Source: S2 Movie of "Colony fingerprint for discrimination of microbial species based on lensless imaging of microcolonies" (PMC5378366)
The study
The authors place a thin, sealed LB-agarose chamber directly on a CMOS image sensor, light it from 12 cm above with a blue LED, and record microbial colonies without any lens. They film several bacteria and a yeast in the same way and measure features of the colony images.

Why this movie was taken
It is the time-lapse record for one species, Staphylococcus aureus ATCC 6538, unlabelled, plated as a 1 µl drop of cell suspension (3.2 × 10^5 cells/ml) and kept at 37°C. The single grey-scale panel is the light pattern projected on the sensor, so contrast comes from scattering and diffraction, not from a stain. Images were captured every 5 min; the printed clock runs from 00 h 00 min to 10 h 00 min. The sensor area is 6.55 × 4.92 mm with 3.2 µm pixels; if the movie shows the whole sensor, one movie pixel is about 10 µm, but this is not stated and there is no scale bar. The paper does not identify the specks present at time zero.

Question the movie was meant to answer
What can be seen of S. aureus colony formation over time with this system, and what do the colony images look like?

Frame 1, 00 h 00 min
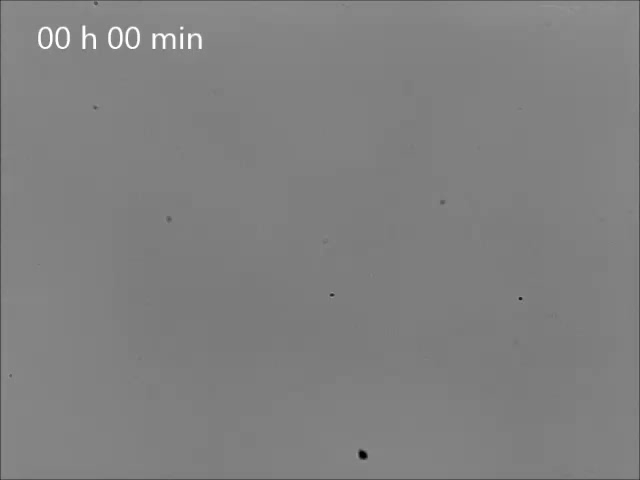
The system is a sparse population of *Staphylococcus aureus*, non-motile cocci about 1 µm across, that has just been placed on nutrient agarose at 37°C. The 1 µl drop carried roughly 320 cells, so most founders probably sit alone or in small clumps, and each can give rise to a separate colony. Elsewhere, this species is known to divide in successive, roughly perpendicular planes, with daughters staying attached after their shared wall splits, so a founder becomes a compact cluster instead of a chain. In rich medium it typically doubles about every half hour after a lag, and as a facultative anaerobe it can switch to fermentation if oxygen runs short in the sealed chamber. The movie asks when such clusters scatter enough light to be detected, and what shape they take as they grow.

At time zero no colony is recognisable. The founders are presumably present but unseen, each smaller than a sensor pixel and nearly transparent, so the blank field does not mean it is empty of cells. The few dark specks are already too large to be single cocci and have had no time to grow here; they are probably dust or debris, though pre-existing cell clumps cannot be excluded. Later enlargement would help distinguish these.

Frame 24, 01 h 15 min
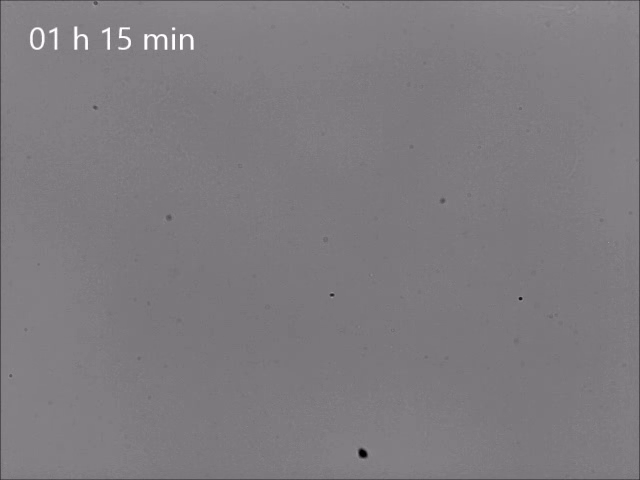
The cocci have produced no recognisable microcolony by 1 h 15 min, as expected if they are still in lag or have only just begun dividing. In lag, staphylococci are known to rebuild ribosomes, enzymes and wall-making capacity before their first division on fresh medium. Even one or two divisions would probably leave packets of two to four cells only about 2 µm across, still smaller than a sensor pixel and weak scatterers, so this silence cannot separate lag from early division.

The darkest specks keep their size and density throughout, which favours inert debris over growing clumps. Many fainter specks become discernible by about 25 min, but they emerge just as heavy video compression eases and then do not steadily enlarge, so they are not evidence of growth. The earlier description of a blank field was too strong, because compression probably hid these faint features; whether any are founders remains open.

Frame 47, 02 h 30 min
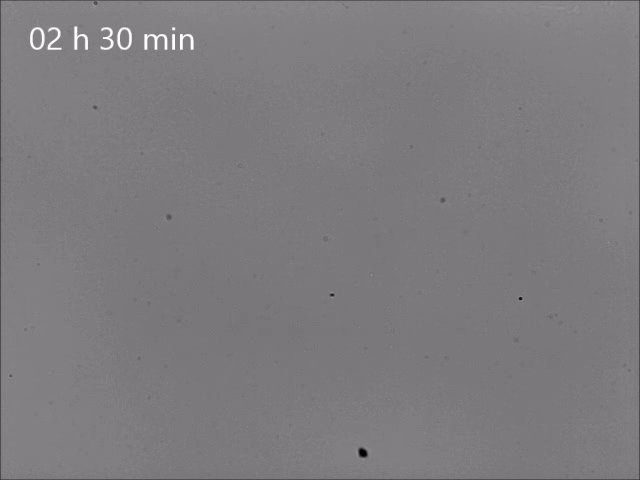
The cocci have probably left lag and are dividing, and the most advanced clusters are only now reaching the limit of detection. Very faint rings have risen out of the background at about four scattered sites since roughly 2 h, and they strengthen in place up to 2 h 30 min, as growing clusters of non-motile cells should. One lies beside an established dark speck. They remain close to noise, and most founders are still silent.

With about 1 h of lag and a doubling every half hour, a founder would have become roughly eight cells. Even with almost no lag it would be about 32, a packet only some 3 to 5 µm across. The first clusters to show therefore probably divided earliest or landed as small clumps. A packet of this size only just reaches the size of a sensor pixel and bends little light, because wet cells and agarose differ only slightly in refractive index, so exponential growth could be well under way unseen at the other sites.

The darkest specks keep their size and density through a period that should span several generations, which strengthens the case that they are inert debris. Some other faint dots were already as strong more than an hour ago, so they are not evidence of growth.

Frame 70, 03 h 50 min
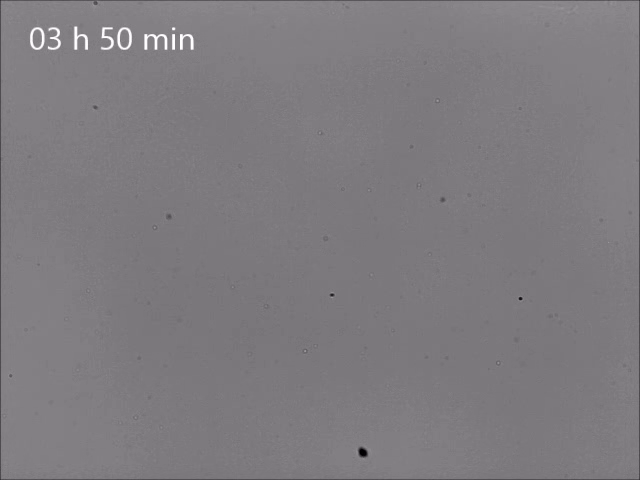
The cocci have now multiplied into detectable microcolonies at most of their sites. About 32 ringed dots can be told from the background, where only about four could at 2 h 30 min, so most founders' clusters crossed the detection limit within these 80 minutes. The strongest have a bright centre and thin dark rim, while many others are still barely above noise. The one beside an established speck persists in place and gains contrast, as expected of non-motile cells whose daughters stay together. The dark specks do not change, further supporting debris.

With a half-hour doubling and a lag of up to an hour, each cluster would hold roughly 50 to 200 cells. It is probably still only several micrometres wide, so the ring is likely its diffraction pattern and not its true edge. The bright centre suggests the nearly transparent mound is redirecting light rather than absorbing it.

The dots differ in contrast, probably because founders differed in lag or began as clumps of different sizes.

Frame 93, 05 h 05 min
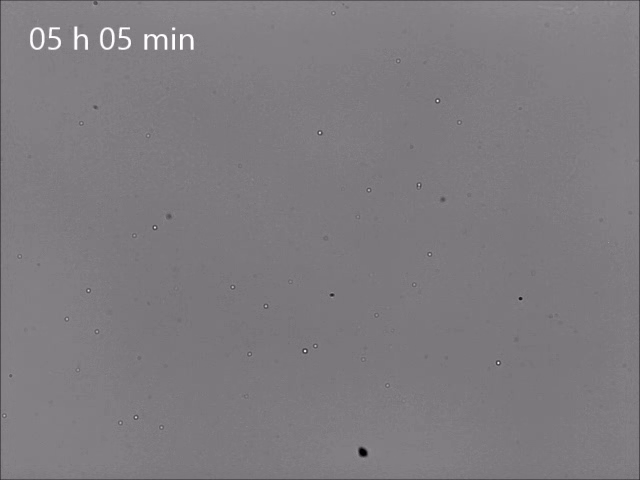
The cocci are multiplying steadily in place, and the last of the main wave of founders is surfacing. About 36 ringed dots are now distinguishable, counting a close pair as one. Those present at 3 h 50 min have stayed put and gained strong bright centres, while only about four weak ones have surfaced since, the last at about 4 h 40 min.

Contrast rises far more than width. At an assumed half-hour doubling, 75 min gives about a sixfold increase in cells, but a mound growing in three dimensions would widen less than twofold. Thickening mounds probably focus light more strongly, like tiny lenses.

The weakest dots now resemble the leaders of two hours or more ago, so founders probably differed by roughly four doublings in lag or starting clump size. The close pair shows two bright points inside one outline and may come from two neighbouring founders. The count is well below 320, perhaps because of clumping, poor viability or cells outside the field. A few faint rings failed to strengthen, so not every ring is a colony.

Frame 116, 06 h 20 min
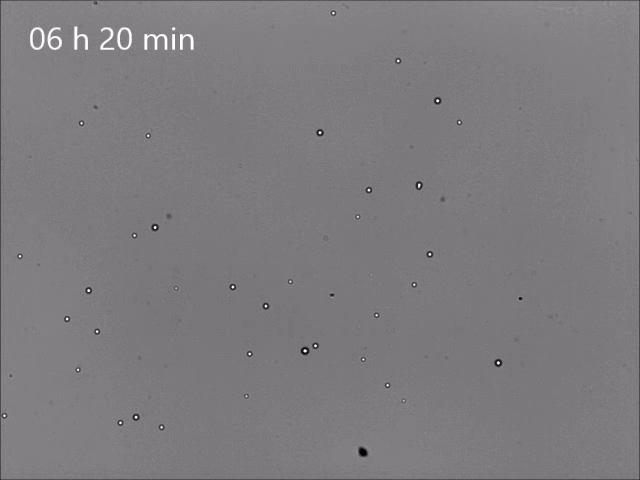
The cocci are still proliferating, and the established colonies strengthen while no new one is detected. All of the roughly 36 colonies were already faintly detectable at 5 h 05 min; one low in the field becomes conspicuous only around 5 h 55 min. Most viable founders have therefore probably been revealed. The early leaders remain ahead while laggards brighten behind them. Colonies that surfaced up to an hour apart take a similar time, typically a little over an hour, to make the same gain in contrast, as expected if founders grow at similar rates from different starts.

Leading colonies gain broader, darker rims around bright centres. Their mounds are probably widening and steepening, so their flanks deflect more light outward while their middles still focus it. With continued half-hour doublings, a leader would hold a few thousand cells, with no visible sign of a growth slowdown.

The close pair now shares one elongated outline with a lopsided bright core, supporting two unequal neighbouring founders, although overlapping diffraction could mimic physical contact. Elsewhere, a small colony keeps growing beside the largest, so local competition is not yet evident.

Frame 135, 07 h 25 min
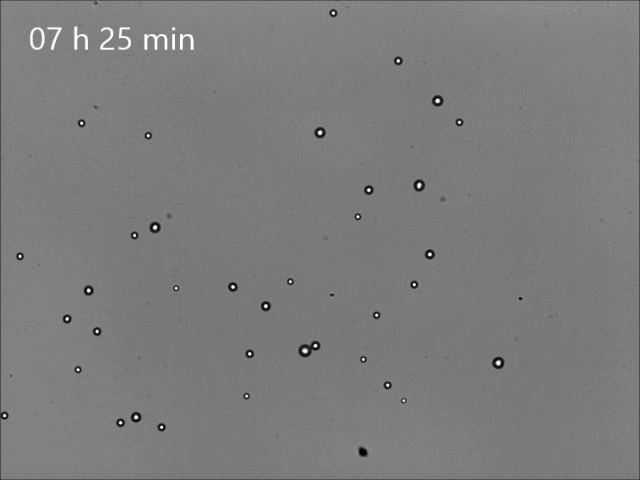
The cocci are still dividing within established colonies, and the same 36 colonies account for almost all the visible growth. A ring barely above the background has appeared above the left-hand colony group since about 6 h 55 min; it could be a very late founder, but it needs to strengthen to count. Every established colony, leader or laggard, gains rim or core contrast without a visible pause. The largest outlines widen by roughly half. In a mound growing in three dimensions that corresponds to somewhat under two further doublings, although diffraction makes the rim an unreliable measure of colony width.

The largest colony and its smaller neighbour now have touching outlines, yet both keep enlarging. Nutrients and oxygen are therefore probably not yet limiting enough to slow either one visibly, and their cells may not actually be in contact.

The fused close pair has become rounder but keeps a lopsided bright core. Division by both founders' descendants is probably filling the gap between them, though a broader diffraction rim could also smooth the outline. The largest colony's bright centre has widened too, perhaps because its mound now has a broader, flatter top.

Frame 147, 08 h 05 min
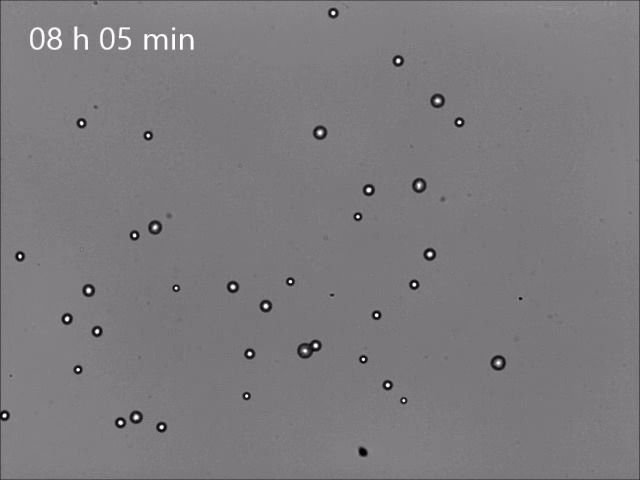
The cocci keep dividing in all 36 established colonies, and the largest mounds are now changing how they handle light. Their solid bright cores give way to a grey interior with a small bright point, first in the largest colony by about 7 h 45 min, then in the other leaders by about 8 h 05 min. Smaller colonies keep crisp white cores, so the switch follows colony size or age more than clock time. Thicker stacks of cells probably scatter more light, and broader, flatter mounds would focus it less tightly at the sensor. The golden carotenoid staphyloxanthin, known in *S. aureus*, absorbs blue light and could contribute, but it usually accumulates later, and *E. coli* colonies, which lack it, also become grey discs in the same study.

Leading outlines widen by a little under a quarter, and smaller colonies by about as much. Half-hour doublings in a mound growing in three dimensions would give about a third in these 40 min, so growth may be starting to ease or the mounds may be spreading more outward than upward. The fused pair keeps its elongated core, so its two founders' mounds have probably not fully merged.

The faint ring above the left-hand colony group persists and has roughly doubled in contrast since 7 h 25 min, so a very late founder is probably emerging there.

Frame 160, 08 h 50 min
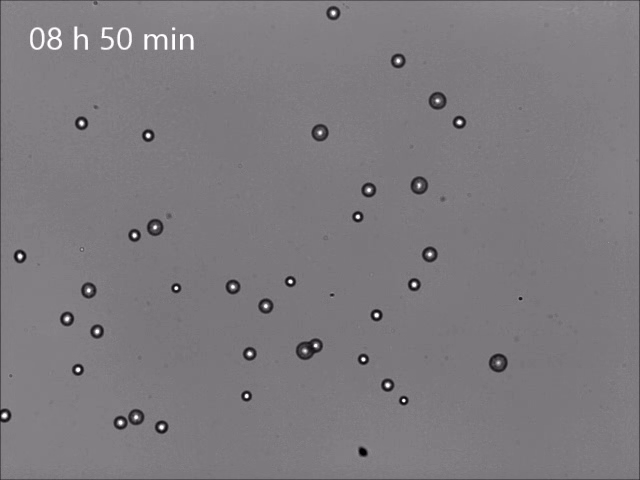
The cocci are still enlarging all 36 established colonies, and the optical switch first seen in the leaders is now reaching mid-sized colonies. Leaders have become broad grey discs whose central points shrink or dim, intermediate colonies are losing their solid cores, and the smallest stay crisply white-centred. This order supports a dependence on colony size or age: thicker mounds probably scatter more light and focus it less. Pigment could add to the greying, but the frames cannot test that.

Leading outlines widen by just under a fifth, against about two-fifths expected from unrestricted half-hour doublings in three dimensions. Mid-sized and small colonies widen by only a little more in proportion, so the shortfall is shared by all sizes and starved interiors in the largest mounds cannot be the whole explanation. Bacterial colonies on agar are known to pass from exponential to steady widening once only an edge zone reaches nutrients (PMC7528005). Something similar, or a shift toward flatter spreading, may be under way, although diffraction makes this tentative.

The touching neighbours overlap further without either visibly stalling, and the fused pair keeps its elongated core. The ring above the left-hand group is several times stronger than at 8 h 05 min and has a bright centre, so a very late founder is now likely.

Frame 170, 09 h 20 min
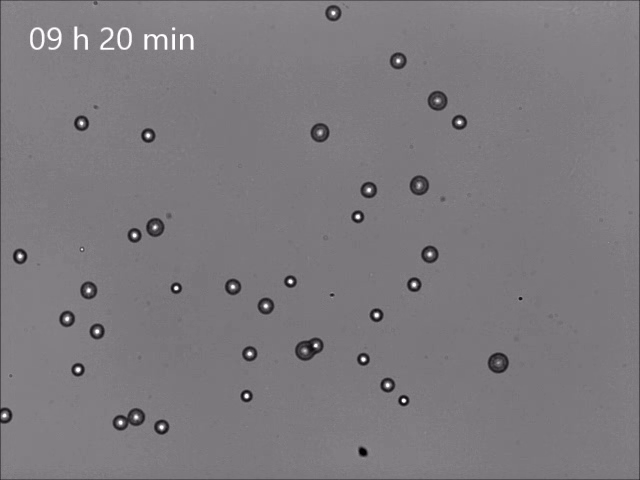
The cocci are still multiplying in every colony, but colonies of all sizes now widen much less than half-hour doublings predict. The leaders' outlines widen by about 9% in 30 min, intermediate colonies by about 11% and the smallest by about 13%, against roughly a quarter expected for one doubling in a mound growing in three dimensions. Oxygen or nutrient shortage would explain this, as would spreading more outward than upward, and diffraction still blurs the true edge. Colonies in crowded surroundings are also starting to lag slightly behind the size expected from when they surfaced, which hints that neighbours are beginning to compete.

The largest mounds now show concentric rings inside a grey disc with a dimmer central point, consistent with broader, thicker stacks that focus light poorly. The fused pair's elongated core becomes more diffuse as its outline rounds, so its founders' mounds are probably merging further. Near the lower left, another two neighbours now come into apparent contact, and neither visibly stalls.

The faint ring above the left-hand group has gained a bright centre and rim, so it is very probably a 37th colony. It brightens at least as fast as the other colonies did at the same stage, which favours a founder with an unusually long lag over one that simply grows slowly.

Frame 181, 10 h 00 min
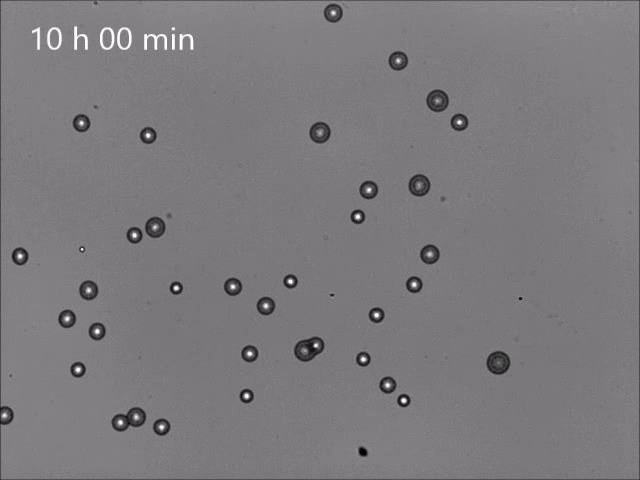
The cocci are still multiplying in every colony at the end of the record, and neighbours now appear to hold each other back. Allowing for when each colony surfaced, those with many near neighbours are smaller than those in sparse surroundings, by roughly a twentieth of their width. This difference was not evident until after 8 h 50 min, as expected if colonies have begun to deplete shared nutrients or oxygen, although a gradient across the chamber could contribute. Leaders widen by about 12% in 40 min and the smallest by about 16%, against roughly 35% for unrestricted half-hour doublings in three dimensions. The frames cannot separate slower division from flatter spreading.

Leaders are now broad grey discs with concentric rings and faint centres, mid-sized colonies have small bright points, and the smallest keep crisp white cores. These stages sit side by side at the same time, so colony size or age, not clock time, sets the appearance.

The late colony above the left-hand group widens clearly, confirming a 37th. Both touching pairs keep enlarging with separate bright centres, so their mounds probably remain distinct despite overlapping patterns. The widest outline now clearly belongs to an isolated colony toward the right. It was not the first to surface and has overtaken earlier colonies, so less competition is a likelier reason than an earlier start. The dense specks stayed unchanged throughout, as expected of debris.

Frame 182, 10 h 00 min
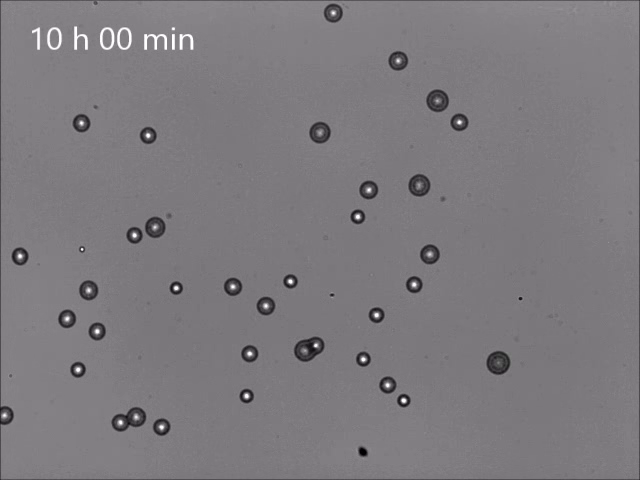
The clock stays at 10 h 00 min and every colony keeps the same outline, rings and centre, so this is the final image being held. The lack of change does not mean the cocci have stopped dividing: the last timed interval still showed growth, and no biological time passes here.

This endpoint shows 37 discrete, mostly round colonies, counting touching neighbours separately. The roundness fits non-motile cells dividing in several planes and pushing outward evenly. Sizes still differ widely, probably because founders differed in lag or starting clump size. Local competition may add to this, but some small colonies are well separated, so crowding alone does not explain it. The broad ringed discs and small white-centred dots probably represent different thicknesses of the same kind of mound, though their ring patterns are not direct images of cell layers. The record ends before any clear growth arrest, so the onset of stationary phase remains unknown.

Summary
*Staphylococcus aureus* cocci do not swim, and daughters stay together, so each founder cell or clump builds a mound where it landed. Growth was probably under way but optically silent until about 2 h, when the first clusters rose out of the background. About four were traceable at 2 h 30 min, about 32 at 3 h 50 min and 36 by 5 h 05 min, after which existing mounds mainly enlarged. From about 7 h 45 min, the largest lost their solid bright centres and became grey discs, probably because broad, thick cell stacks scatter light and focus it poorly. Mid-sized colonies followed by 8 h 50 min, while the smallest kept white cores. A late 37th colony was barely visible from about 6 h 55 min and clear by 9 h 20 min. Every colony still grew at 10 h. Colonies of all sizes widened proportionally less late on, which edge-driven growth, flatter spreading or shortage could explain. After 8 h 50 min crowded colonies fell slightly behind sparse ones, suggesting local competition. The dark specks present at time zero never grew, as expected of debris.

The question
The movie answers this clearly for colony appearance and timing, but only partly for the growth process. Individual founders are not recognisable at 0 h. The first rings are faint at 2 h 30 min, microcolonies are present at most sites at 3 h 50 min, white-centred with dark rims at 7 h 25 min, and mixed with grey discs at 8 h 50 min. At 10 h there are 37 mostly round colonies, counting the early fused pair as one: large concentric-ringed discs, mid-sized discs with bright points, and small white-centred dots. The system therefore shows where and roughly when colonies arise and how they enlarge. It cannot resolve divisions, cell number, height or true edges, because the rings are partly diffraction, and recording ends before growth arrest.

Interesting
1. The 37th colony surfaces nearly 5 h after the first and about 2 h after the 36th. Once visible it brightens at least as fast as the others did, so a very long lag is likelier than steadily slow growth; slow early divisions or damage remain possible. Single-cell microscopy from plating would show when that founder first divides, and regrowth would test whether the delay is inherited.

2. Leaders' outlines widen at a roughly constant absolute rate between 7 h 25 min and 10 h, and smaller colonies do nearly the same. This suggests expansion driven by edge cells, as known for bacterial colonies on agar (PMC7528005), so falling proportional growth need not mean the edge is slowing. Confidence is low to moderate because diffraction affects the outline. Confocal height maps with a growth-rate reporter, under varied oxygen, would test it.

3. Final size follows the order in which colonies surfaced very closely, so start time or founder clump size matters most. Crowding adds a smaller effect, about a twentieth of the width, that emerges only after 8 h 50 min, and an isolated colony overtakes earlier ones to become the widest. Confidence is high for the pattern and moderate for competition as its cause, because a gradient across the chamber could contribute. Plating dispersed, differently labelled cells at several densities would test this and show whether touching mounds mix.

